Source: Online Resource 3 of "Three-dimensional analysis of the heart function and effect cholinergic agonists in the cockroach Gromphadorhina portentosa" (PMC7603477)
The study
The authors combine video through a stereomicroscope with an isotonic transducer to follow the opening, closing and valves of the cockroach heart, a tube also called the dorsal vessel, and test acetylcholine, nicotine and muscarine on it.

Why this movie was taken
It is one of two nicotine recordings of the intracardiac valve in the third abdominal segment. The preparation is a semi-isolated heart of a male (head, legs, ventral surface and viscera removed) in saline. Drugs were given as a 20 µl drop on the heart; the text cites this movie when discussing 5.3 µM nicotine, but its caption gives no dose. Single panel, no fluorescent marker and no labels in the first and last frames. The valve is not always in the same focal plane, so contrast can vary. The view is probably ventral; which side is anterior, the frame interval, the scale and the time of nicotine addition are not stated. Many frames are repeats.

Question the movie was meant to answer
How do the intracardiac valve and the surrounding heart move in the presence of nicotine?

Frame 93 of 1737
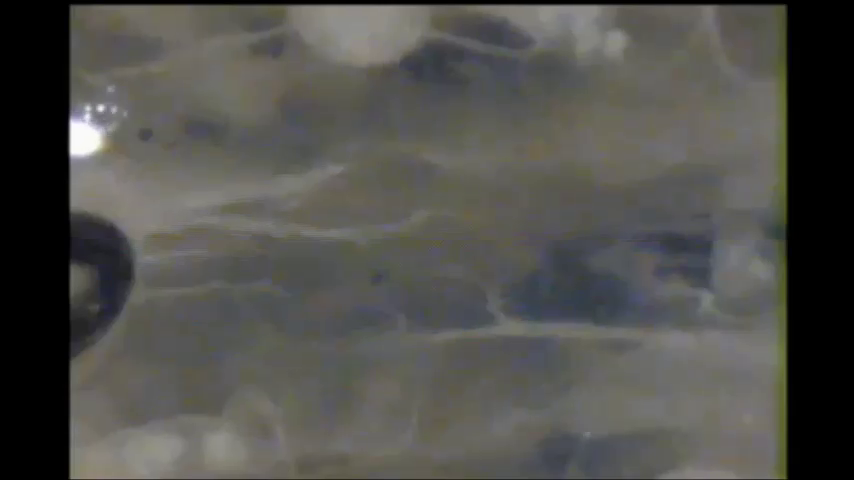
The cockroach's dorsal vessel, a muscular tube running along its back, is exposed here in the third abdominal segment, flanked by pale rounded lobes, probably fat body, and pale branching strands that are probably tracheae supplying air, perhaps with some connective or muscle fibres. In insects generally, haemolymph enters such a heart through paired slits, the ostia, during diastole. Systole then drives it mainly forward, and intracardiac valve flaps help limit backflow, while alary muscles and elastic suspension help the wall re-expand.

With the head and ventral surface removed, central nervous control is largely gone, but the heart muscle and any cardiac neurons left along the vessel can still sustain beating. Nicotine tests the cholinergic input: it activates nicotinic acetylcholine receptors, probably on those neurons more than on the muscle itself, since insect muscle is typically driven by glutamate. It could change rate, force or resting tone, and therefore how fully the valve opens and closes.

A title reading "Control" has just introduced this section, so the heart shown now is the untreated reference. The long pale strands border a broad central band, probably the vessel, and the darker pocket within it may be the lumen near the valve. The flaps are not clearly resolved, so one frame cannot fix the beat phase or the flow direction.

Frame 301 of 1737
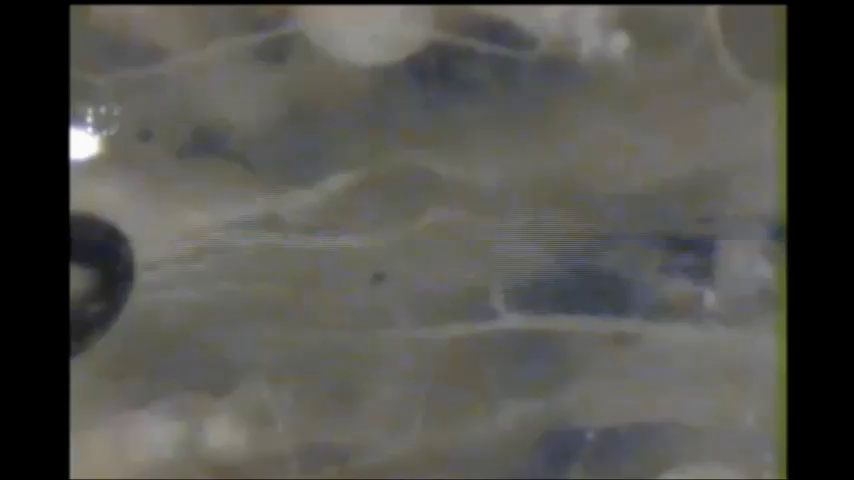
The untreated heart is beating steadily: its wall and the attached strands complete eight cycles here, about 26 frames apart, while the large fat-body lobe beside it barely moves. Contraction of the vessel's muscle, followed by elastic and alary-muscle recoil, would explain this cycle. The strands at one end of the segment splay apart and then draw together, probably passively following the wall.

The dark pocket is not a fixed opening. In every beat it disappears for about 9 to 12 frames while a dark area appears at the opposite end of the central band, then returns. This could mean that regions on either side of the valve open and close at different phases, but tilting or focus changes could also hide and reveal them. In the current frame the pocket is open and comb-like smearing across nearby tissue shows a rapid movement under way.

The flaps remain unclear, so flow direction and systole cannot be assigned. Since this is the control section, complete closure in every beat and the 26-frame interval are the reference against which nicotine must be judged.

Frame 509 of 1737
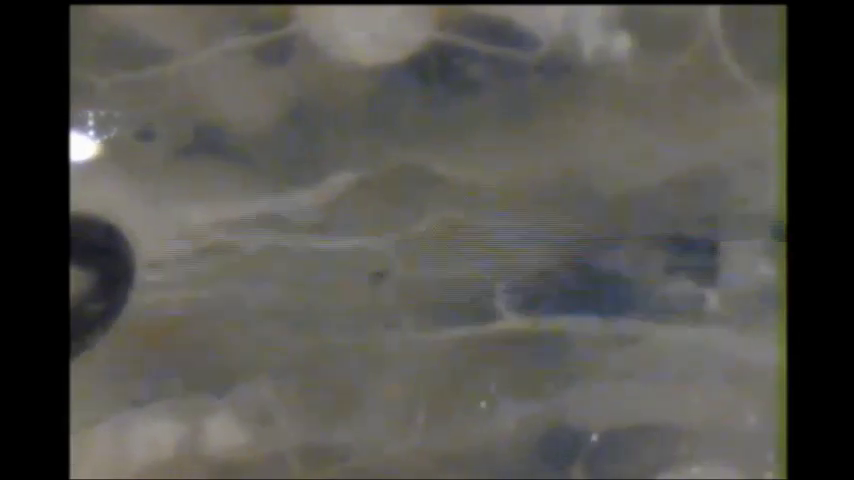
The untreated heart keeps a regular beat and closes its valve region in each one. Eight more closures pass at about 26 frames each, and the wall returns almost exactly to its starting position, so there is no arrest and no progressive shift in resting position. Muscle contraction and elastic or alary-muscle recoil probably alternate to produce this.

Within each beat the pocket opens abruptly beside the side branch, while the long bordering strand is nearly level. The strands at the opposite end then splay and the long strand and its branch tilt. The pocket next narrows from the branch side and disappears as the opposite end darkens, and the strand swings back to level before reopening. Because this reciprocity recurs in step with the beat, random focus drift is unlikely. Compartments on either side of the valve may fill and empty alternately, but a beat-linked tilt could also expose each in turn.

The current frame is back at the pocket-open posture, with smearing showing fast wall motion.

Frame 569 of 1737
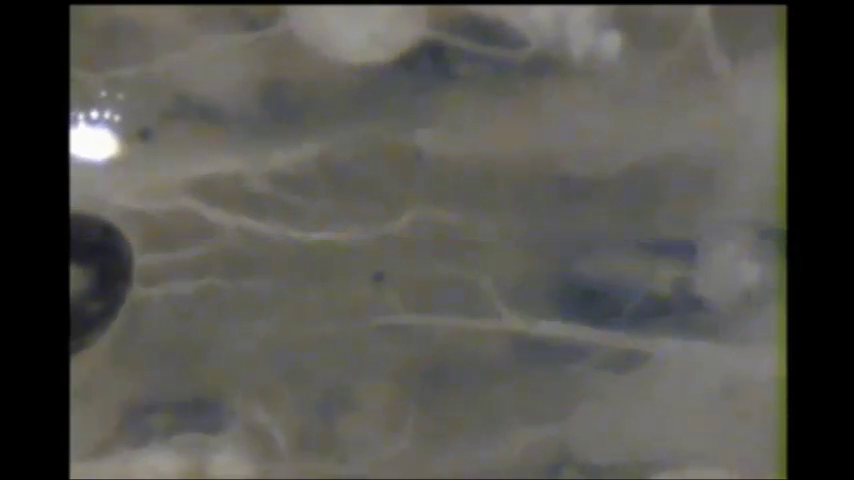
The heart keeps its control rhythm, but the last full beat before the break is weaker. The first closure here is complete and lasts about 12 frames. The next comes on time, 27 frames later, yet lasts only about 6 frames and leaves a dim remnant of the pocket on the side away from the branch, while the opposite end darkens less than before. An isolated shallow beat can therefore occur without any drug, from natural variation in drive or filling.

Afterwards the pocket reopens, the strands splay and the long bordering strand tilts as usual. In the current frame, a pale tongue crosses the pocket while the strands are splayed. It could be a valve flap swinging into the lumen, or a fold of wall coming into focus. Dark patches beside the fat body, outside the central band, also come and go, which weakens the idea that darkness marks only filling compartments; beat-linked tilt probably contributes.

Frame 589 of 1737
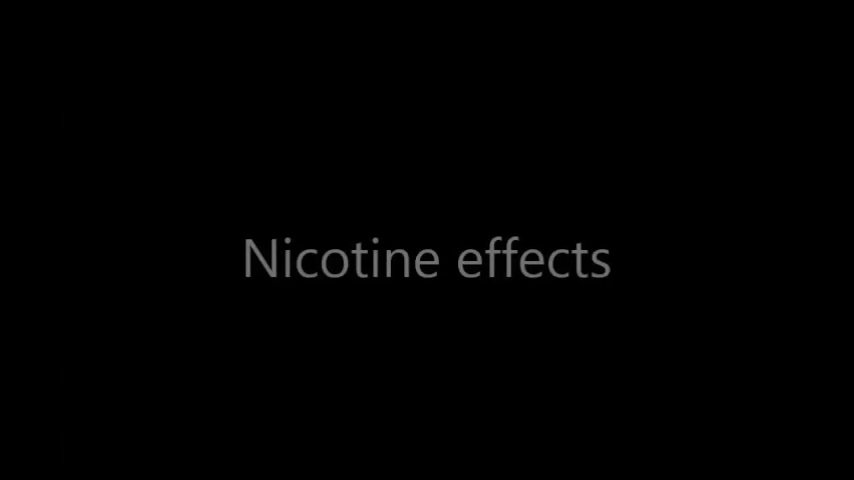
The heart is out of view here, so the movie shows nothing of its beat. Just before the break it barely changed: the strands stayed splayed and the pale tongue still lay across the dark pocket, so this was a brief sample of one posture and not an arrest.

A title reading "Nicotine effects" now divides the recording and closes the section labelled as control. That section shows the rhythm which the isolated heart and any surviving cardiac neurons sustain without the drug: eighteen closures about 26 frames apart, all complete but the last, with little drift in resting position.

That gives a reference for what follows. Nicotinic excitation of cardiac neurons could alter beat rate, while sustained depolarisation or receptor desensitisation could weaken the beat. Raised muscle tone might keep the wall from re-expanding and restrict the valve. The cut hides how much time passed between the two recordings.

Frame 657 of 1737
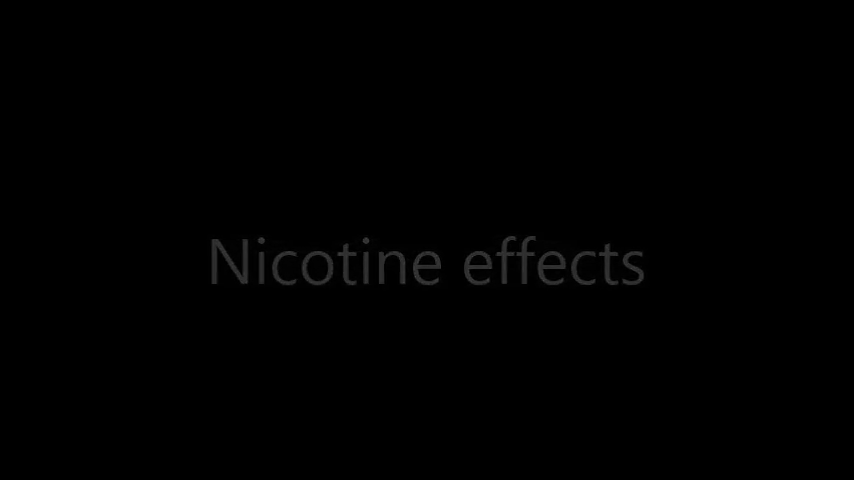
The heart stays out of view behind the "Nicotine effects" title, which is now fading, so this interval shows nothing about its beat, its tone or its valve. The title's length is an editing choice and says nothing about how long nicotine has been reaching its receptors.

When the heart returns, the useful comparison is with the control section, in which the dark pocket opened and vanished about every 26 frames while the wall came back to nearly the same positions. If nicotine mainly excites cardiac neurons, the wall should still make full excursions, perhaps at a different rate. If it raises muscle tone, the wall should rest closer to its contracted posture, with smaller excursions and a valve that opens less. A shift of the whole field would instead suggest that the preparation or focus moved when the drop was added.

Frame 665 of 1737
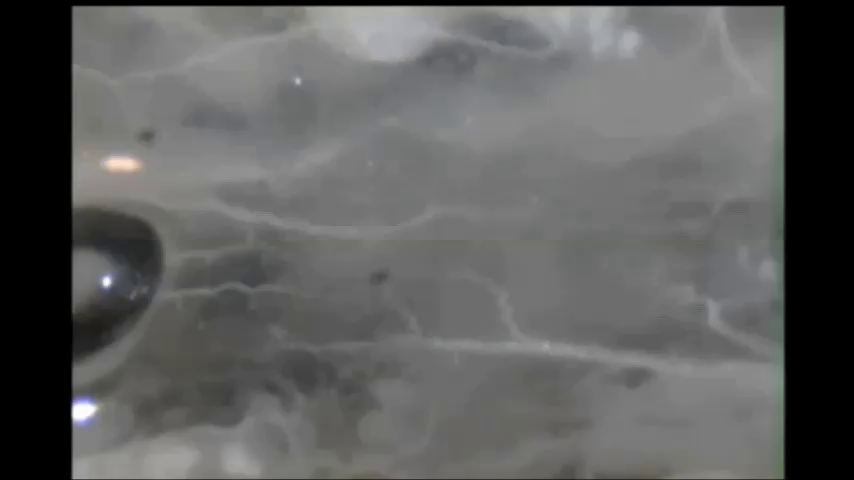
The heart is back in view, now in the part of the recording titled for nicotine, but a single posture cannot show whether it is beating faster, more weakly or not at all. The long strand and its side branches still border the central band, so the vessel and its probable tracheae remain recognisable. Within the band, the wall near the side branch looks uniformly pale with no wide dark pocket, while darker patches lie between thin, wavy strands at the opposite end.

That resembles the pocket-closed posture of the control, so it could be an ordinary phase of the beat. Nicotine-raised muscle tone holding the wall contracted would look similar, as would a valve out of focus. The wavy strands are probably slack, which fits local shortening or simply their resting course.

The dark-rimmed round body beside the strands is not a heart chamber. A similar body lies beside the heart in the authors' other valve recordings, so it may be part of the recording set-up, such as the transducer's contact, or an air bubble. The fat body and this body sit slightly differently from before the cut, so the preparation was moved between the two recordings.

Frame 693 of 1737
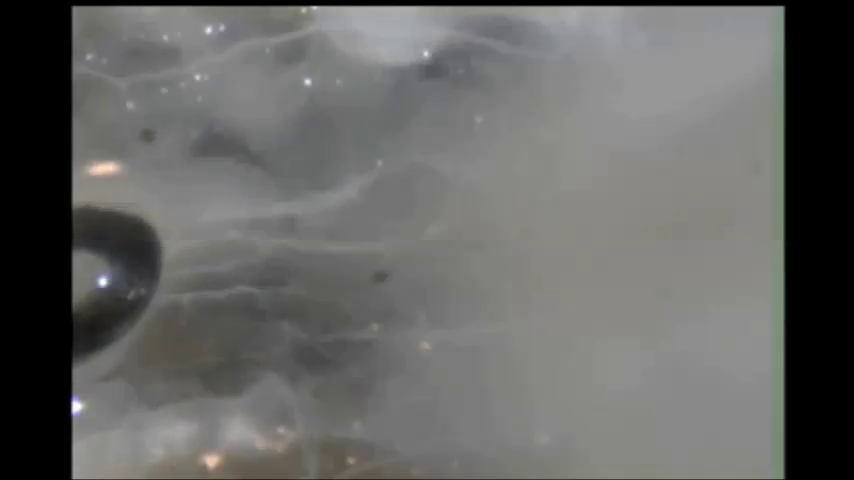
The heart completes a full cycle of pocket opening and closing, so it is neither arrested nor held closed by raised muscle tone. The pocket beside the side branch starts closed, opens wide as the opposite end turns paler, stays open while the long strand tilts, then narrows from the branch side and closes. This repeats the control's reciprocity, and it fits either alternate filling across the valve or beat-linked tilting of the wall.

A featureless, out-of-focus veil then hides the valve side of the segment. It is probably a pipette or the drop being delivered close to the lens, since tissue in the uncovered half stays sharp. If so, nicotine arrives no earlier than this, and the beat just shown is probably still untreated.

The uncovered strands are in the pocket-closed posture, with darkening between them, as in the preceding beat. No drug response can be judged yet.

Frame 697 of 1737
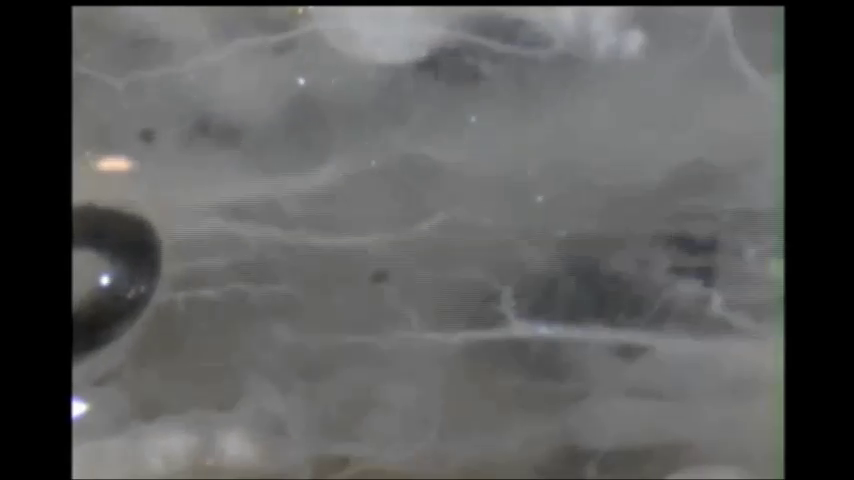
The heart is still moving as the out-of-focus veil clears from the valve side, so whatever passed in front of the lens neither stopped it nor visibly displaced it. The fat-body lobe and the dark-rimmed body lie where they did before, so the change within the vessel is local wall motion and not a shift of the preparation.

The wall has swung from the pocket-closed posture to the pocket-open one: the dark pocket is wide beside the side branch, while the opposite end has turned paler and its strands have shifted. Comb-like smearing across the vessel shows that the wall is moving fast. This is the same reciprocity as in the control, and the pocket reopens about 24 frames after its previous reopening, so muscle contraction and recoil continue much as before.

A pipette or drop remains the likely cause of the veil. If it has already delivered nicotine, the drug must still mix and diffuse to its receptors, so this posture is best treated as an early reference, not a response. The flaps remain unresolved, and remaining haze lowers contrast.

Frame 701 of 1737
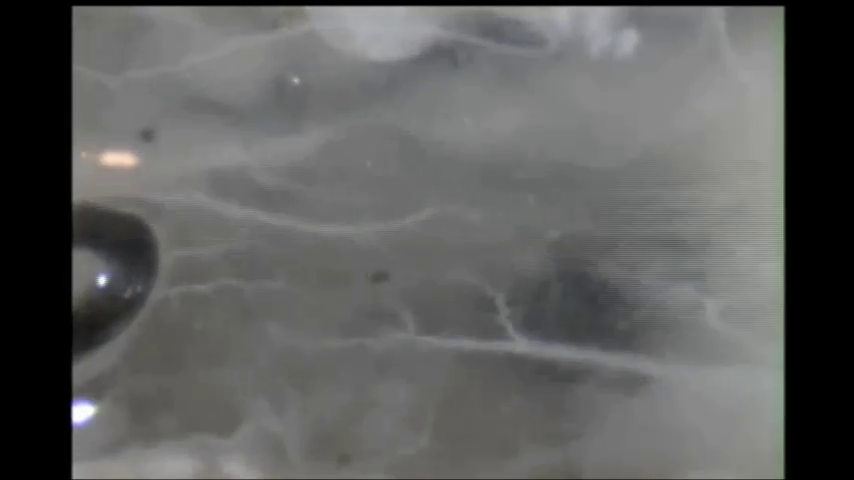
The heart carries on into the next part of its beat: the pocket stays open beside the side branch while the long bordering strand tilts away from it at the valve end. The side branch leans with it, and the wavy strands at the opposite end shift the other way and come into sharper view. The fat-body lobe and dark-rimmed body barely move, so the wall is deforming locally, probably through contraction or recoil that pulls the attached strands along. The same tilt with an open pocket occurred in the control, so it gives no sign of a nicotine effect.

The pale veil thickens again over the valve end, with comb-like smearing that shows it is moving, so a pipette or spreading drop may still be there. The pocket's far margin and the pale structures beyond it fade under this veil, so their loss cannot be read as valve closure.

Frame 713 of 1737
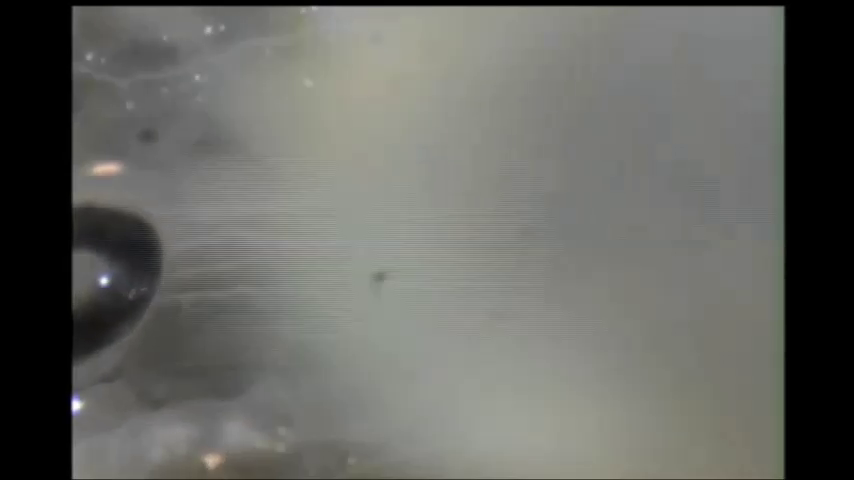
The heart makes at least one more wall movement before something covers it. The long bordering strand swings from its tilt back to nearly level, while the tissue between the wavy strands at the opposite end darkens. This is the same change that accompanied pocket closure in the control, so contraction and recoil are probably continuing, although the pocket is already hidden and its closure cannot be confirmed.

The veil then spreads from the valve end across most of the segment, first gradually and then abruptly. New glints appear over the still-visible tissue and existing reflections shift, which suggests that the saline surface was disturbed, probably by a pipette or the drop touching it. This makes nicotine delivery more likely here than at the first, brief veil, which may have been only an approach.

Any nicotine would still have to mix and diffuse to receptors on cardiac neurons or muscle. With the valve hidden, neither arrest nor excitation can be inferred.

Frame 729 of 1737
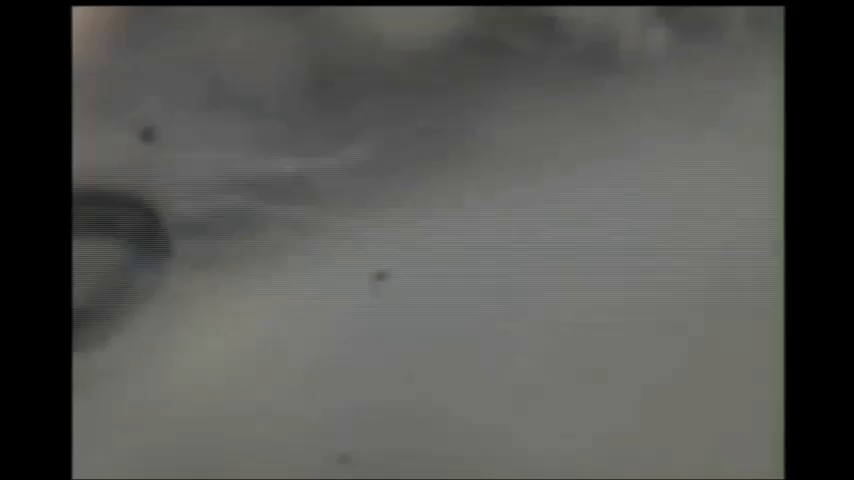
The heart is almost entirely hidden, so its beat and valve cannot be followed, but this is probably when the drop of nicotine reaches the saline over it. The veil advances over the segment, draws back far enough to expose the dark-rimmed body and nearby tissue unchanged, then covers them again. That back-and-forth suits a hand-held pipette better than a spreading drop, which I had left open.

A cluster of new glints then flares over the tissue beside the vessel. By the current frame the familiar reflections are gone, and the dark-rimmed body and remaining strands are blurred and slightly displaced together. A disturbed saline surface bending the light would explain this, although the preparation may also have been nudged, so the blur is not a contraction.

If the drop has landed, nicotine must still mix and diffuse to receptors on cardiac neurons or muscle. The first clear beats afterwards will need checking for a changed focus or position before any difference is credited to the drug.

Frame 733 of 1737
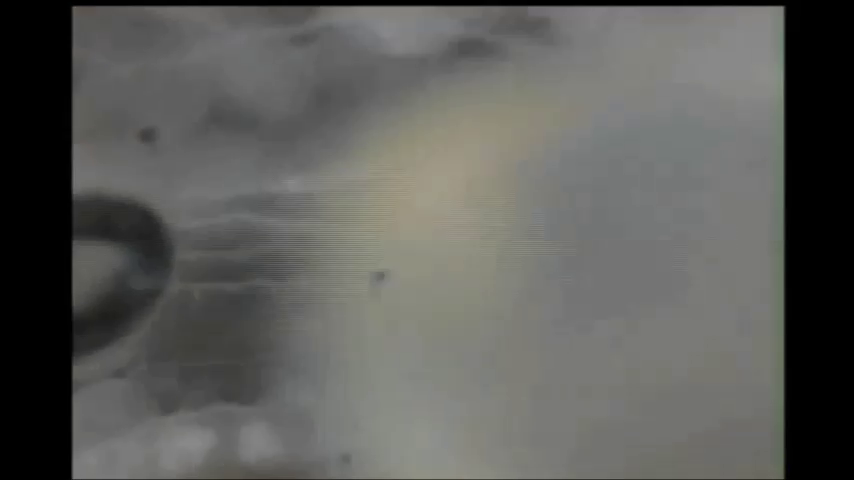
The heart's uncovered end comes back into view with its strands and neighbouring tissue intact, but the valve end is still hidden, so the beat cannot yet be followed. The strands beside the dark-rimmed body run nearly parallel, with dark tissue between them and a broad dark area reaching toward the pale lobes. That resembles the darkening that accompanied pocket closure in the control. It could be an ordinary phase of the beat, raised muscle tone or a change in lighting, and one posture cannot separate these.

The blur lifts from the strands while the dark-rimmed body stays nearly in place, which favours optical obstruction or a disturbed saline surface over lasting damage or a large shift of the preparation. Smearing along the veil's edge shows it is still moving, probably as the pipette withdraws.

If nicotine has been delivered, it is probably only beginning to mix toward receptors on cardiac neurons or muscle, so no response can be claimed.

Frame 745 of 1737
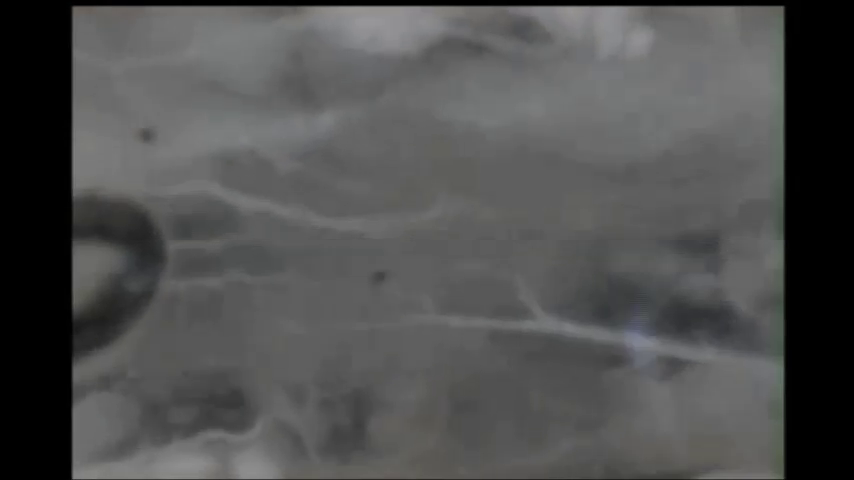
The heart is still moving as the veil, probably the pipette, withdraws past the valve end, so delivery neither arrested it nor locked its wall in one posture. The long bordering strand swings from nearly level to a clear tilt and its side branch leans over, while the broad darkness at the opposite end, near the pale lobes, fades. This is the baseline's open-pocket, tilted-strand posture. The darkening I flagged last time as possible raised tone was therefore more likely a passing phase of the beat or a lighting change.

Beside the branch the pocket is dark and broken up by pale tissue, which could be valve flap or folded wall, much like the tongue seen in the baseline. The pocket emerged from behind the veil, so its opening itself was not seen.

If nicotine was delivered, it is probably still diffusing to receptors on cardiac neurons or muscle. One partial wall movement shows retained contraction and recoil, but not a changed rate or strength.

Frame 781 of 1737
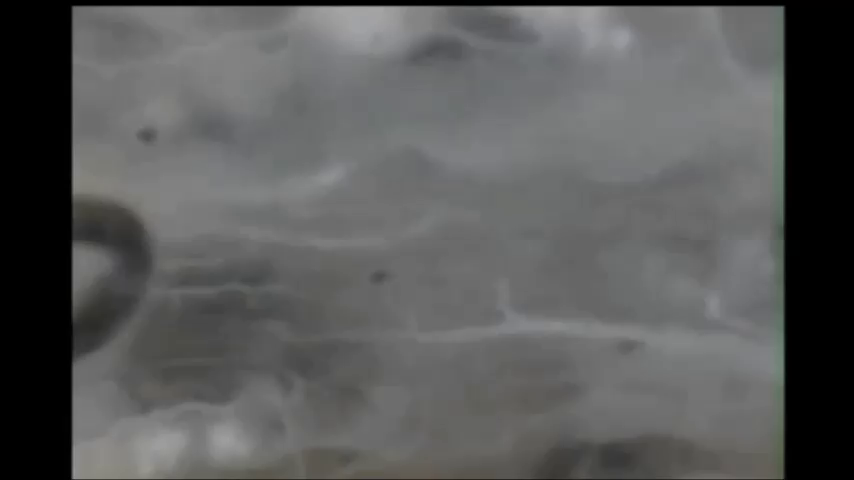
The heart is beating rhythmically after the probable nicotine delivery, and its valve region still closes completely. The pocket narrows from the side-branch end, vanishes as the long strand levels, reopens and tilts the strand, then narrows and closes again. The two closures begin 24 frames apart. That is slightly sooner than the control's 26 frames but matches the one cycle seen just before the veil, and the first closure lasts about 9 to 12 frames, as in the control. Nicotine has therefore not yet produced a clear change in rate or closure.

Reopening happens within one three-frame step, whereas the pocket then shrinks over about 12 frames. The closing edge sweeps away from the branch while the opposite end darkens. A contraction travelling along the wall could do this, with elastic and alary-muscle recoil reopening it quickly, but tilt and focus could contribute. The pale tissue beyond the pocket could be a flap or folded wall.

The dark-rimmed body and strand junction shift slightly the same way after the first closure, suggesting that the preparation or overlying saline moved, not a nicotine effect.

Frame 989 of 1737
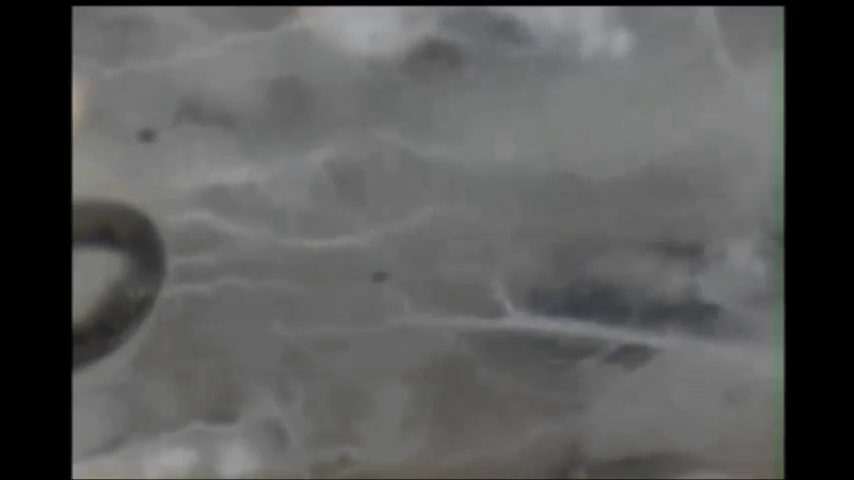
The heart now loses full closure of its valve region while its beat quickens, the first clear change after the probable nicotine delivery. The pocket still vanishes in the next four beats, but for less time: about 9 frames in the first two, then 6, then 3. From the following beat, around frame 900, it no longer closes and only narrows to a little over half its open area. The darkening at the opposite end fades with it, so whatever links the two sides of the valve is lost together.

Meanwhile the beat interval shortens from about 24 frames to about 22 or 23, against 26 in the control. The long strand's swing falls to less than half its control size, while the fat body stays still, so this is the wall and not the preparation. Nicotinic excitation of cardiac neurons or of the heart's own pacemaker could speed the beat. The shallower closure could follow from having less time per beat, from depolarised muscle contracting weakly, or from altered tension in the wall. The gradual loss over several beats fits a drug spreading through the saline, though a drop of plain saline was not tested.

